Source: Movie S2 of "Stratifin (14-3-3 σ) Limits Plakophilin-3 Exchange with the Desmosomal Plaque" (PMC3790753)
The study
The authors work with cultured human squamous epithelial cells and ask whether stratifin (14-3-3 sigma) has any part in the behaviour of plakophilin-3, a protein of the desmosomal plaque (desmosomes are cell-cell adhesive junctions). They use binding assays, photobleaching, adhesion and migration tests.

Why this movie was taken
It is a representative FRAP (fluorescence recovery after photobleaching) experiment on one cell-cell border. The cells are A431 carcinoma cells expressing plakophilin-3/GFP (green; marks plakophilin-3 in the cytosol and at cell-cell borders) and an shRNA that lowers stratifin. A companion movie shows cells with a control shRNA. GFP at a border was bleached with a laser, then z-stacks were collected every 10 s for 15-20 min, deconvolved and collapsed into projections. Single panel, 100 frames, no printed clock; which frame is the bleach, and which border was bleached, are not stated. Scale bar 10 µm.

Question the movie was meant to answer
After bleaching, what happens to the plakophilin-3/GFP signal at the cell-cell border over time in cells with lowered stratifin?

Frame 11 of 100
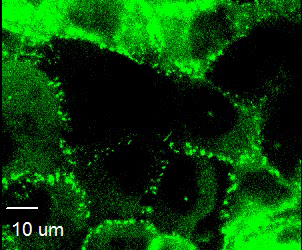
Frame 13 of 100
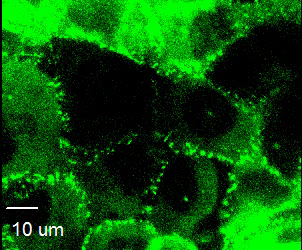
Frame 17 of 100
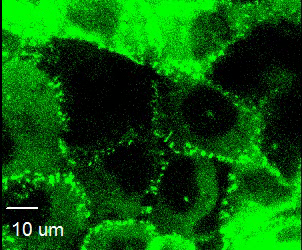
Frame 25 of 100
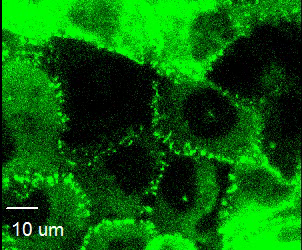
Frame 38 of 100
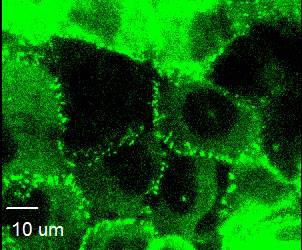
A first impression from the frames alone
Border and adjacent cytosol recover to the same fraction, so most of the plaque plakophilin-3 may exchange despite an apparent 40-45% shortfall. Seen: border puncta and the haze behind them reappear together, rise together, and level off together after about frames 38-51, both near 55-60% of their earlier level by the notes' measurements, while untargeted borders hold. Established: plateau FRAP signal depends on the fluorescent fraction of the supplying pool as well as on the mobile fraction. Inference: divided by its local supply, the border is nearly back to its starting ratio, so the conventional immobile fraction may be small in this stratifin-depleted cell. The neighbour across the border is nearly dark, so one cell supplies almost all the fluorescence, which makes this border easy to model. Saturated pre-bleach plaques limit the precision.

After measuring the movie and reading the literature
Laser also bleached the junction's protein supply
When the glow of a junction protein was erased at one cell border, the laser also erased about 40% of the glowing protein in the cell that refills it, so in this one cell the incomplete refill may partly reflect a dimmed supply, although a test on the cell's unbleached border did not support full exchange and a stable share of about a fifth fits as well.

The decisive experiments (a second bleach, photoactivation, linear stacks) are not available, and the indirect test I could run did not support full exchange. The claim kept is therefore narrow: in 2 of 2 bleached cells the laser also removed about 40-50% of the cytoplasmic plakophilin-3/GFP that supplies the border, so an uncorrected plateau may understate exchange. By how much is unknown.

The first reader's numbers exist: border band and adjacent cytosol both end at 0.57 in displayed pixels. Their synchrony is not secure. At frame 11 the entire field in both movies drops by a nearly constant 35-44 grey levels and returns over about ten frames. This additive shift, clipped at black, makes dim regions seem to recover together and hides bleach depth. Its cause is unknown.

With the shift removed, border signal above its flanks outpaces the cytosol beside it, 0.65 against 0.42 at frames 25-30, and levels near 0.8; low-saturation rows agree. The 57% comes largely from haze averaged with the border. The local ratio of 1.3-1.55 shows that the adjacent haze is a poor denominator. Across the cell the far quarter falls from 0.94 to 0.81 while the near quarter rises from 0.33 to 0.62; whole cytoplasm ends at 0.74, or 0.67-0.79 by mask choice.

For the 1 stratifin-depleted border, a model fed by this depleted supply gives a mobile fraction of 1.13 [0.98-1.28], but an undepleted supply with 19% immobile protein fits equally well. Full exchange also predicts that the cell's unbleached bottom border should dim. It stayed at 0.98 [0.90-1.09] at frames 31-38 and 1.06 at 49-56, reaching 0.92 [0.81-1.08] only at the end. That speaks against full exchange, with the reserve that a neighbour shares this border and borders elsewhere scattered from 0.73 to 1.44. In the 1 control cell, border excess falls to 0.36-0.44 late, also unfavourable, though saturated.

The paper calls the unrecovered part stable, plots border curves only, and describes no pool correction. Its Figure 5C box contains much cytosol, but whether it was the measuring region is not stated. That bleaching a large region can mimic an immobile fraction is already published. This is an instance of a known confound, measured in two cells; it neither overturns the paper's stable pool nor tests its stratifin effect.

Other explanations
1) Real stable plaque fraction of about 20% with effectively undepleted supply: fits equally well, and is supported by the unbleached border holding near 1; against it, the supply was measurably depleted. About 0.35 as main cause of the border-specific shortfall. 2) Offset dip and black clipping create the parallel curves: shown for the first ~10 frames; cannot make the late plateau, where the offset is near 0. Inclusion of haze in the border band makes the 57% figure (about 0.8 without it). 3) Near 'cytosol' in the projection includes slowly exchanging membrane or lamellar material bleached with the border: would explain the lasting gradient and a ratio above 1; about 0.4 as contributor; it undermines the first reader's denominator. 4) Reversible GFP dark state (known): near-to-far redistribution and differing time courses argue against it as main cause, but it may add to the 0.60 to 0.74 rise. 5) Local shape or focus change: possible late, when ridge intervals widen.

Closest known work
Nearest: PMC4446327 (opened) says fluorescence loss from bleaching a large region might be mistaken for an immobile fraction; same principle, membrane-diffusion FRAP, not desmosomes. PMC3790753 (opened): same movie and plateau, read as a stable pool. PMC3747223 (opened): intensity profiles separate junction recovery from cytoplasmic diffusion, and desmoplakin has low turnover; other proteins, and the separation there lowers rather than raises the exchange estimate. PMC2627934 (opened): paxillin/vinculin with cytoplasmic, slow juxtamembrane and about 20% immobile pools; similar to rivals 1 and 3. PMC4601390 (opened, passages): dystrophin tip recovery compared with cytoplasmic pool. PMC4169462 (opened): GFP photoswitching in FRAP. PMC3182251 (opened): nothing relevant found. Left as new: only the measured pool loss in these 2 cells; no supply-corrected plakophilin-3 recovery found in 10 searches.

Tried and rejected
Raw ROI curves as evidence of synchrony (common offset). Top-3-pixel ridge minus cytosol (excess 1.05, inflated by noise and ignores the dark side). Near-cytosol as model input (m=1.54, rms 0.040, above the physical limit, a check: this goes against the first reader's denominator). Saturation as cause of the high border fraction (low-sat rows agree). Control against shSFN immobile fraction (1 cell each, control 46% saturated). Upper-right border of the same cell as a supply-loss probe (already 0.74 at f14-16, so partly bleached or offset-affected). Other cells' borders as a tight baseline: one (diagonal) read 0.70-0.81 and another drifted to 0.73-0.76 without being targeted, so the method's error is about ±25%, which also limits trust in the target's 0.8.

